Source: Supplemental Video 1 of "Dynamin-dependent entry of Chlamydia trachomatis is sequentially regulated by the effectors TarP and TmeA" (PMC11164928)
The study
The authors infect cultured cells with Chlamydia trachomatis serovar L2 and film entry of its infectious particles (elementary bodies, EBs). They test whether the host GTPase dynamin 2 (Dyn2), known for cutting vesicles from membranes, takes part, and whether the secreted bacterial effectors TarP and TmeA affect it.

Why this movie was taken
It compares Dyn2 around EBs lacking TarP, without and with Ryngo 1-23, a small molecule that promotes Dyn2 oligomerization. Live Cos7 cells express RFP-Dyn2 wild type (red); ΔTarP EBs, labelled dTarP, are green (their dye is not stated for this movie). MOI 20. Top row: Mock; bottom row: 40 µM Ryngo 1-23. Each row has two side-by-side fields, apparently separate examples, though this is not stated. Spinning disk confocal, 60x objective; images every 20 s for 30 min in the full recordings. The file has 40 frames, so it may show only part of a recording. No clock or scale bar is visible.

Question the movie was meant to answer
How does the Dyn2 signal behave over time around ΔTarP EBs, and does it differ between mock and Ryngo 1-23?

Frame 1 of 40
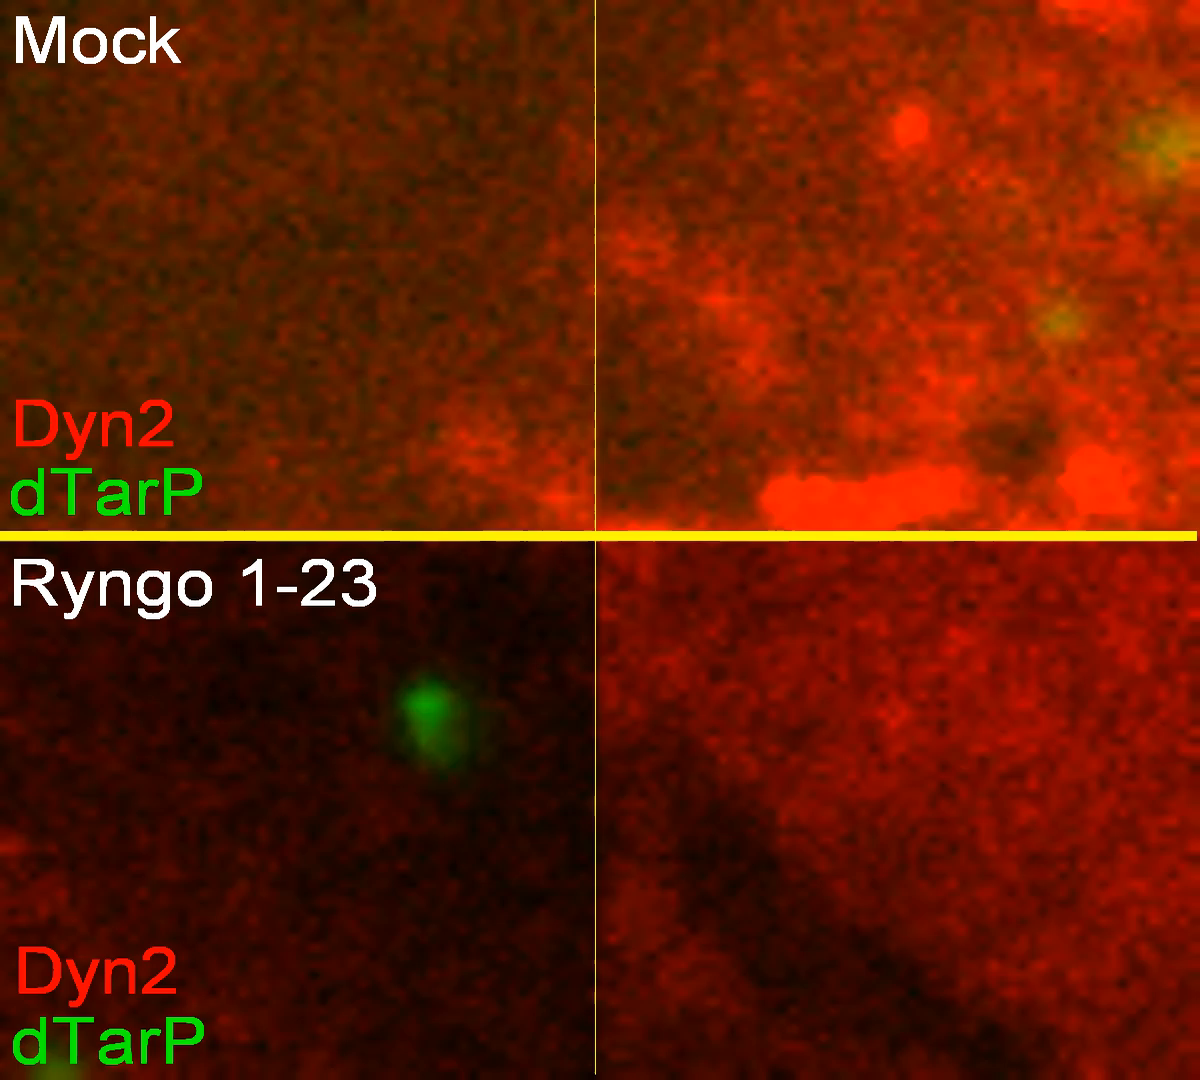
Chlamydial elementary bodies are infectious but cannot replicate until they are inside a host cell, so they inject effectors that make the cell engulf them. In other work, TarP nucleates and bundles actin, while TmeA activates N-WASP and Arp2/3. Dyn2 normally cycles between a cytosolic pool and curved membrane, where it assembles into helical collars, hydrolyses GTP and pinches off vesicles; it also binds actin and its regulators. These EBs lack TarP but should still deliver TmeA. The experiment asks whether Dyn2 still gathers around them and leaves again, and whether pushing Dyn2 to oligomerize with Ryngo 1-23 changes that.

At the start, no EB carries a distinct Dyn2 collar. In the treated fields, one EB, or perhaps a touching pair, lies over a Dyn2-poor region with no local enrichment, and the neighbouring field shows only diffuse Dyn2 crossed by a depleted band, possibly a cell edge or thin region. The two mock fields are overlapping views of one region: the same Dyn2 haze fills a shared corner of both, so they are not independent cells. One view has no clear EB. The other holds two faint EBs amid strong Dyn2 signal, but their overlap cannot be separated from that background. Its intense Dyn2 patches lie away from the EBs and are probably endocytic or overexpression clusters. Because Dyn2 levels already differ between mock and treated fields, each EB must be judged against its own surroundings.

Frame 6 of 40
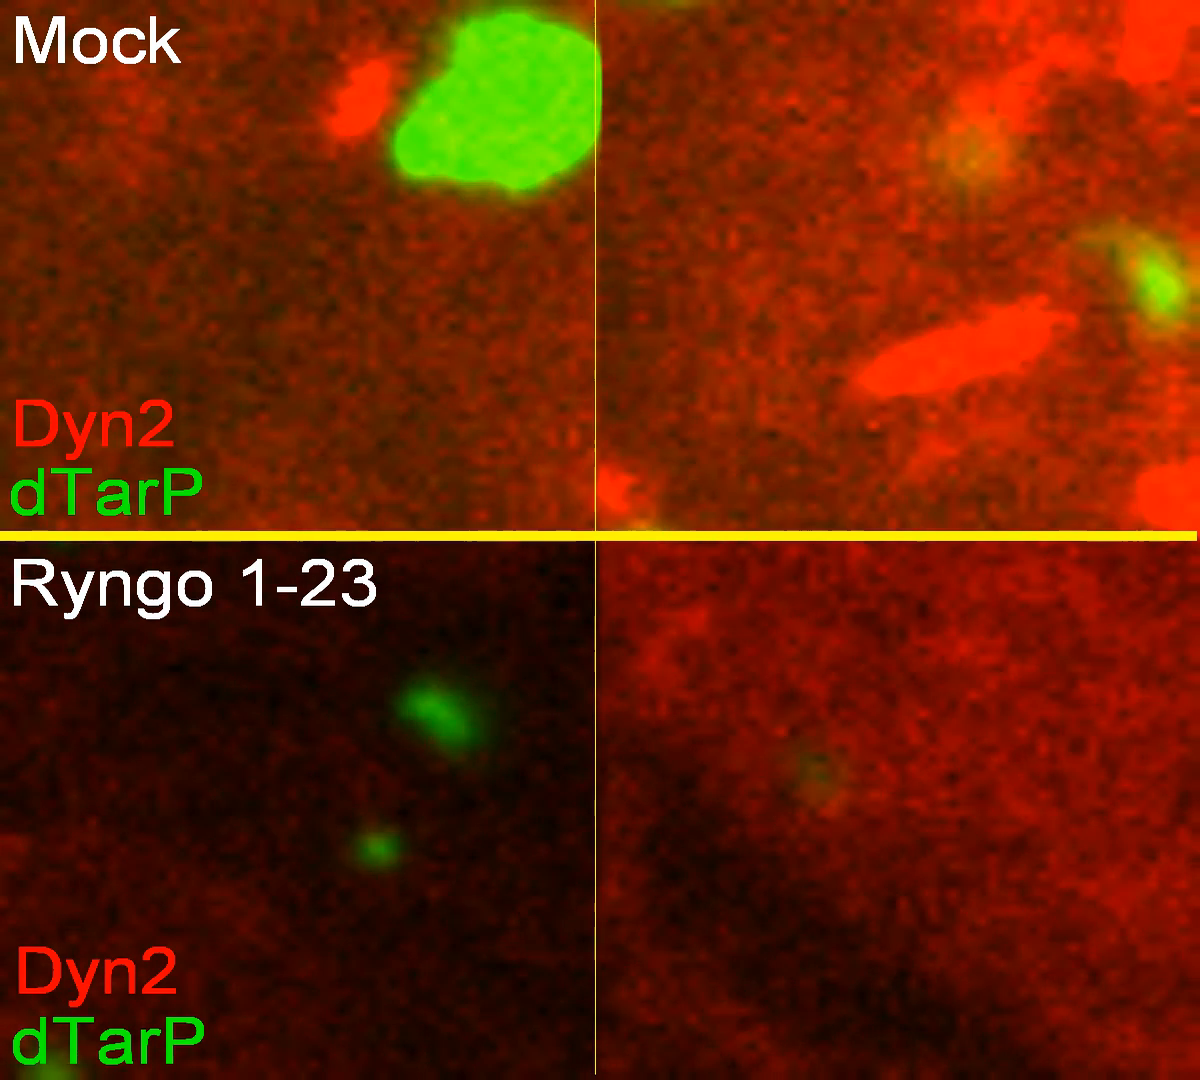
EBs are still settling onto the cells, but none has built a lasting Dyn2 collar. In one mock view, two bright bodies land within one frame interval and merge into a mass far larger than the other EB signals, probably a clump, though saturation exaggerates its size. A compact Dyn2 focus was already there before the landing. It then strengthens and comes to abut the clump, so contact may have reinforced it, but the EBs did not trigger its appearance.

In the other mock view, what seems to be one faint EB drifts onto a Dyn2 patch, overlaps it briefly, then largely separates. This could be short-lived recruitment or a chance crossing. The largest Dyn2 patch moves, shrinks and elongates without an EB on it. It is too large for a single endocytic pit, so a mobile membrane compartment or overexpression cluster is likelier.

Under Ryngo 1-23, one EB has arrived in each field, and neither these nor the resident EB gains local Dyn2, so the drug alone has not yet produced visible assembly there.

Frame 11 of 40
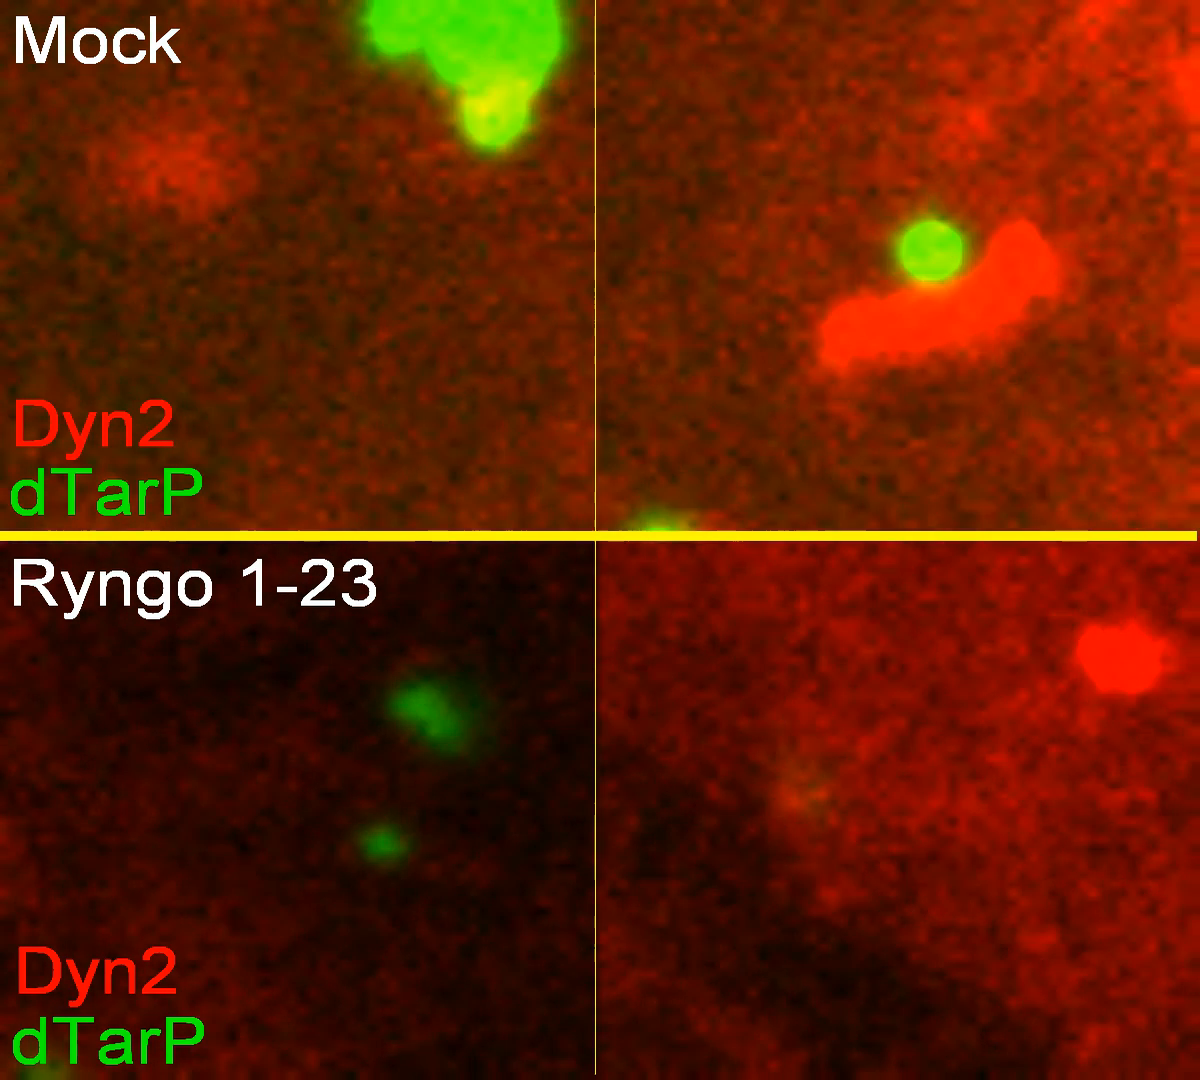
Dyn2 now gathers against EBs lacking TarP in both mock views, so TarP is not strictly needed for close association, although recruitment is still unproven. In one view, a round EB settles just above the elongated Dyn2 patch and stays put. The patch thickens until it touches the EB, then bends into a one-sided cradle beneath it. TmeA-driven actin assembly could be drawing in Dyn2 or deforming the membrane there, but the patch predates contact and was already changing shape.

In the other view, the Dyn2 focus overlaps the clump's edge, weakens almost to nothing as the clump changes shape, then Dyn2 reappears on the clump's protruding lobe. This could be new assembly at the clump or another crossing, so stable attachment is not shown. A separate Dyn2 patch with no EB swells and then collapses to a faint remnant within a few frames, showing how quickly Dyn2 turns over on its own.

Under Ryngo 1-23, EBs still lack clear enrichment. A compact Dyn2 patch appears away from them and persists, possibly drug-promoted assembly, but mock cells make similar patches.

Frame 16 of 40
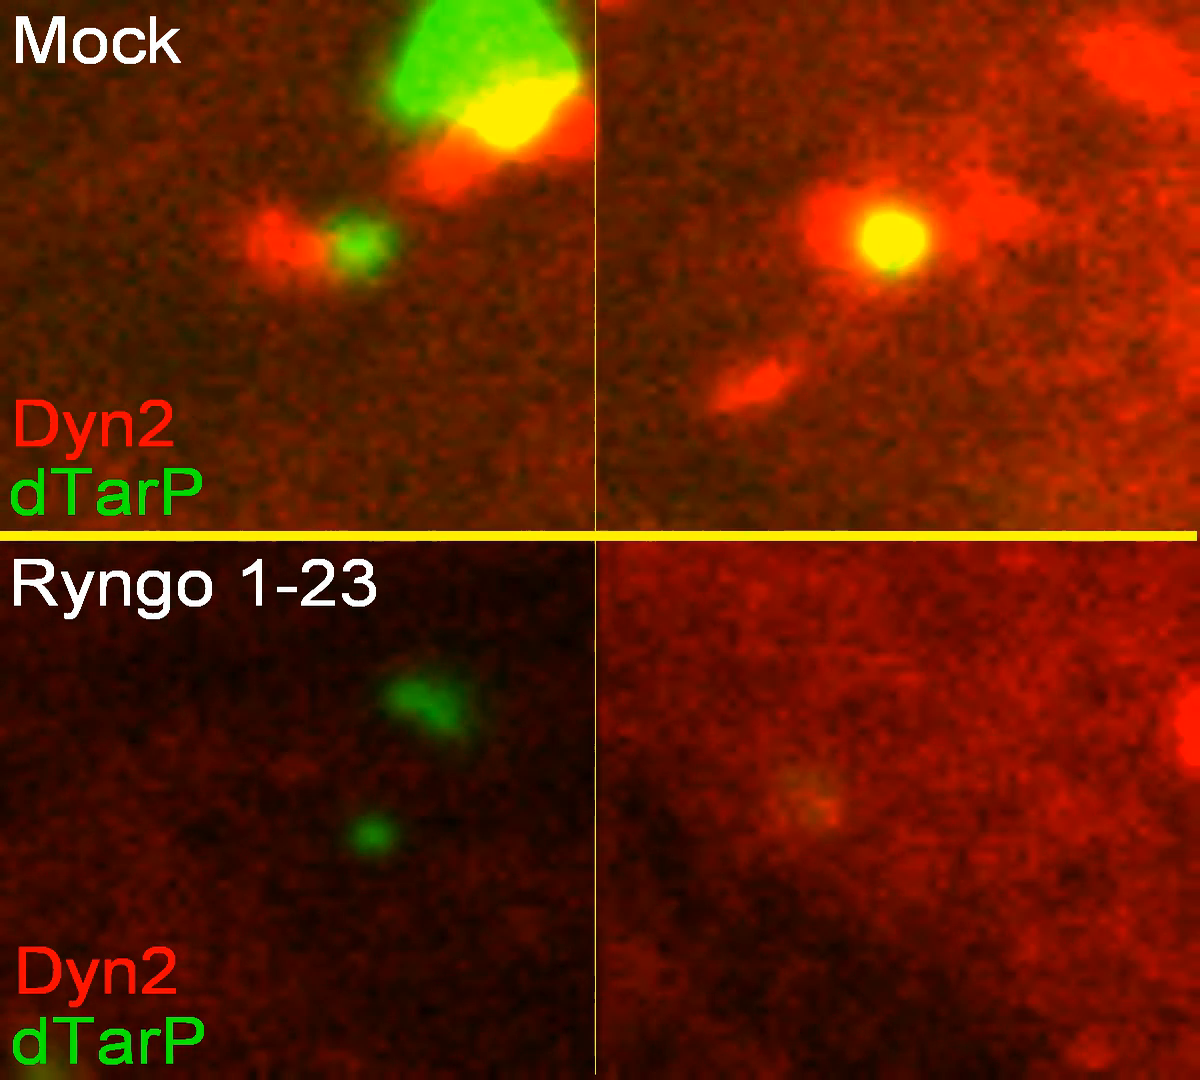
Mock cells now concentrate Dyn2 at EBs lacking TarP, strengthening the case for association. Beside the clump, a new EB appears with no distinct Dyn2 touching it, and a strong patch stands along one side two frames (40 s) later. That patch was not built from nothing: the remnant of the earlier EB-free patch drifts toward the EB through several frames as a faint haze, then brightens abruptly on reaching it. Contact may have boosted Dyn2 already moving through the area, or the meeting may be chance. Along the clump's lobe, Dyn2 spreads into a broad fringe.

In the other mock view, Dyn2 moves from cradling the EB to overlapping it completely. The elongated patch then contracts around the EB and leaves a small fragment behind. The EB was already bright before this overlap, and the much brighter clump added no Dyn2 signal when it landed, so bleed-through is unlikely. TmeA-driven actin and membrane remodelling could gather Dyn2 this way without TarP, but overlap alone does not show a scission collar or completed entry.

Under Ryngo 1-23, the EBs barely move and gain no clear Dyn2, while the EB-free patch drifts out of view. Differences in attachment or expression could contribute to this contrast, so it cannot yet be assigned to the drug.

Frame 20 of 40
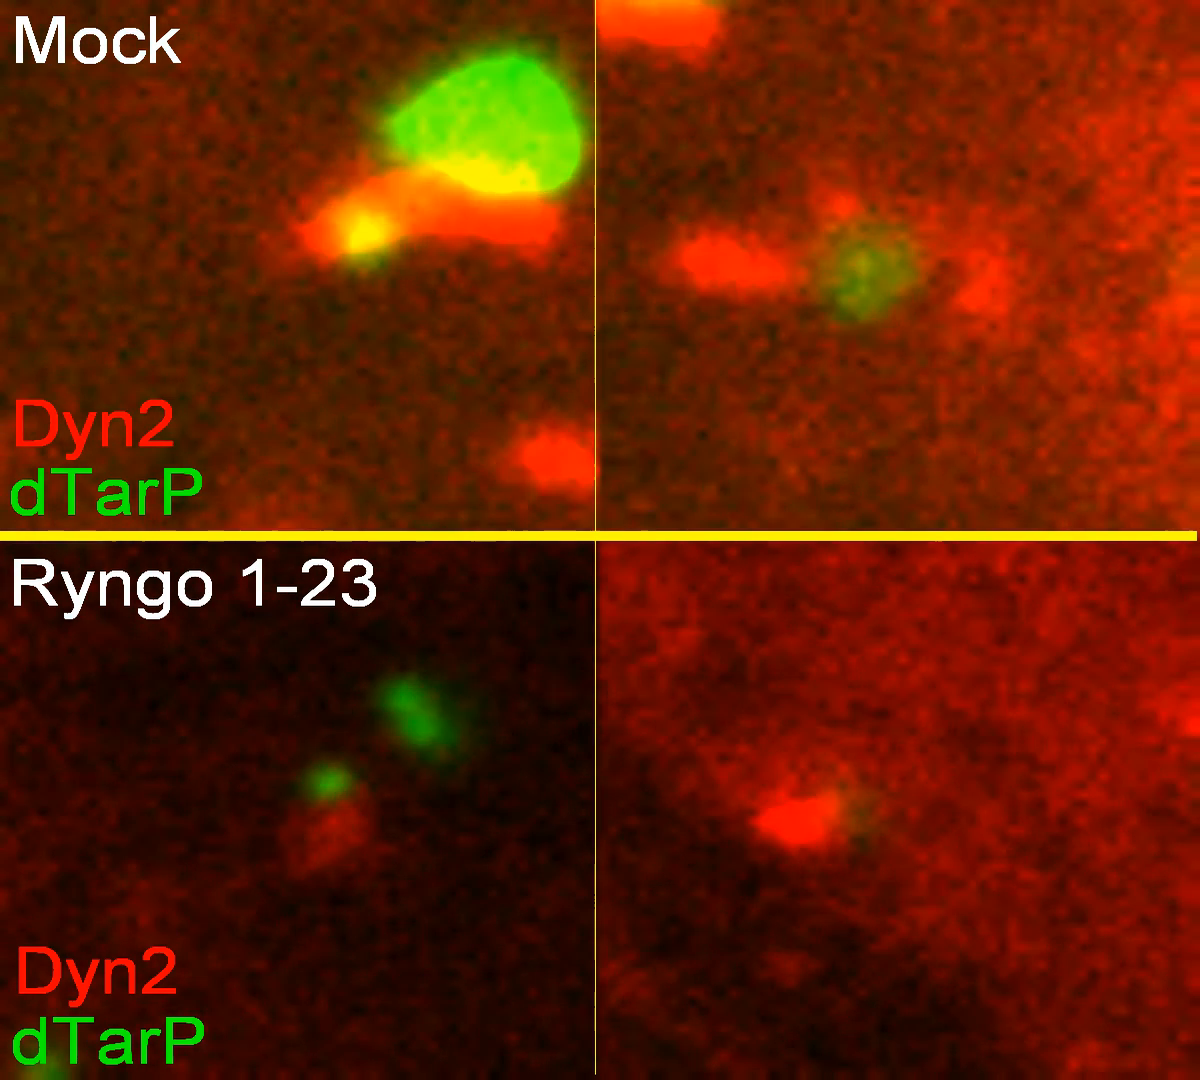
Dyn2 now builds up beside EBs lacking TarP under Ryngo 1-23 too. In one treated field, a Dyn2 focus appears next to the only EB there and enlarges in every frame. In the other, a weaker patch forms against the smaller, later-arriving EB, mostly on the side it is moving away from, while the longer-resident EB gains none. Both recruiting EBs had been in place for about 4 minutes without a local patch, which favours recruitment. Both patches become visible in the same frame, so the clips may have been aligned to that moment, and a delay relative to mock cannot be read from the frame number. TmeA-driven actin is a plausible source, but the drug's contribution is unclear.

In mock, Dyn2 leaves the EB it had covered: the overlap breaks into surrounding patches, one of them elongated. The EB also dims and broadens, so it may be moving out of focus; Dyn2 loss alone does not show scission or entry. At the clump, Dyn2 spreads into a band that engulfs the small neighbouring EB. The patch that appears below this band is the same elongated assembly seen again in the overlapping view, so it should be counted once.

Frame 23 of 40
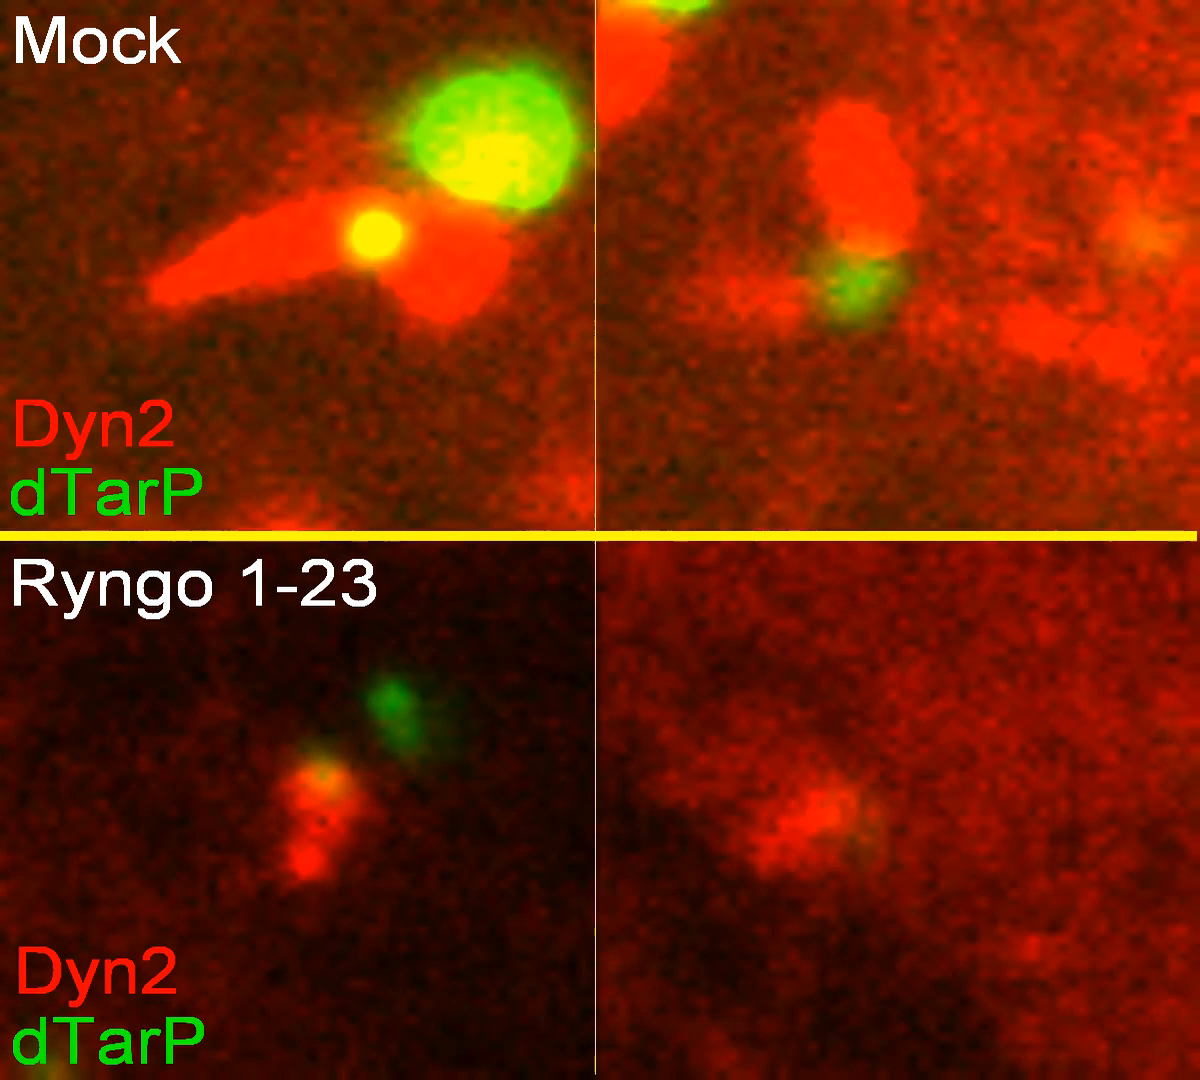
Dyn2 is assembling and dispersing around untreated EBs lacking TarP in cycles, not as a single pulse. In one mock view, the small patch left on the EB's flank grows in every frame into a large lobe pressed against it, while the neighbouring elongated patch swells briefly and then fades. The EB sharpens again, so its earlier dimming was probably focus drift and the Dyn2 loss did not mark completed entry. In the other mock view, Dyn2 expands into a tapering arm and a second lobe, with the small EB at their junction. These assemblies are much larger than an EB, so they suggest Dyn2 on actin-rich membrane folds more than a scission collar. In other work, TmeA-associated actin without TarP forms mini-ruffles and blooms instead of compact spots (PMC12203932), which fits this picture, though actin is not labelled here.

Under Ryngo 1-23, one Dyn2 patch more than triples in area and extends over its EB, supporting recruitment, while the adjacent EB still gains none. In the other treated field, the compact focus loosens and spreads around its faint EB. Its area rises even as its peak fluctuates, so this looks like redistribution more than loss.

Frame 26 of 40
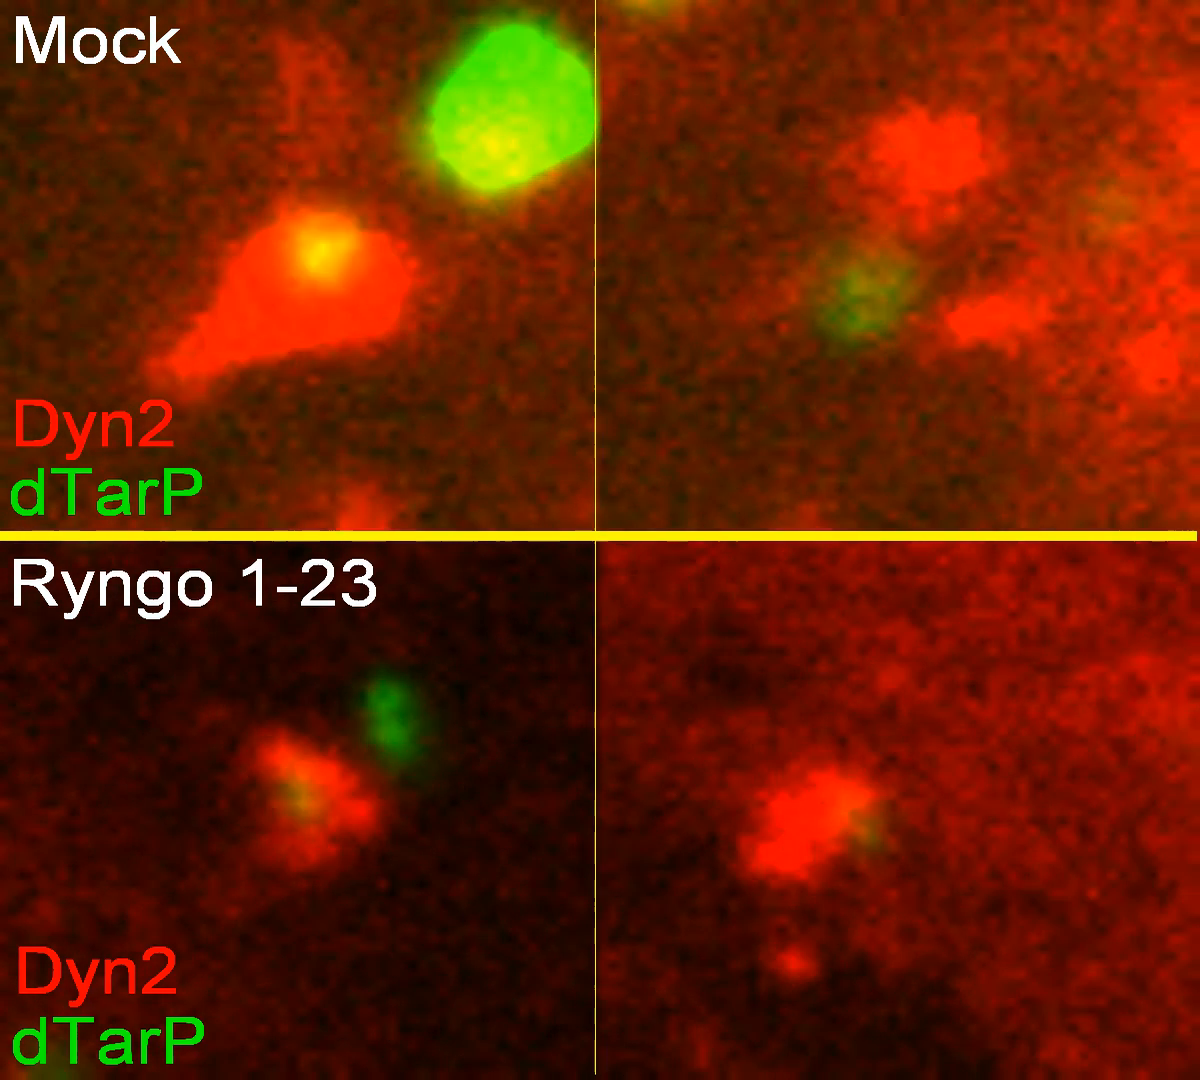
Under Ryngo 1-23, Dyn2 keeps accumulating at both EBs it had reached. In one treated field, the lopsided patch enlarges and reorganizes until Dyn2 flanks the EB on several sides, while the adjacent EB still has no patch of its own. The Dyn2-surrounded EB itself dims to about 60% of its earlier peak signal; its neighbour stays constant, so focus alone does not explain this. In the other field, the loosened focus strengthens and nearly doubles in area, staying mainly on one side of its EB. The drug may favour growth of these assemblies, but untreated Dyn2 also rebuilds, so persistence is the better test.

The mock views diverge. In one, Dyn2's arm and lobe merge into a single mass around the small EB as it separates from the clump; a faint extension from the clump reaches toward it, then disappears. Actin-driven membrane pulling could do this, though actin is not labelled. In the other, the large Dyn2 lobe detaches from its EB and shrinks while a small patch forms nearby. That EB blurs and dims, as it did before recovering earlier, so focus drift is likelier than entry.

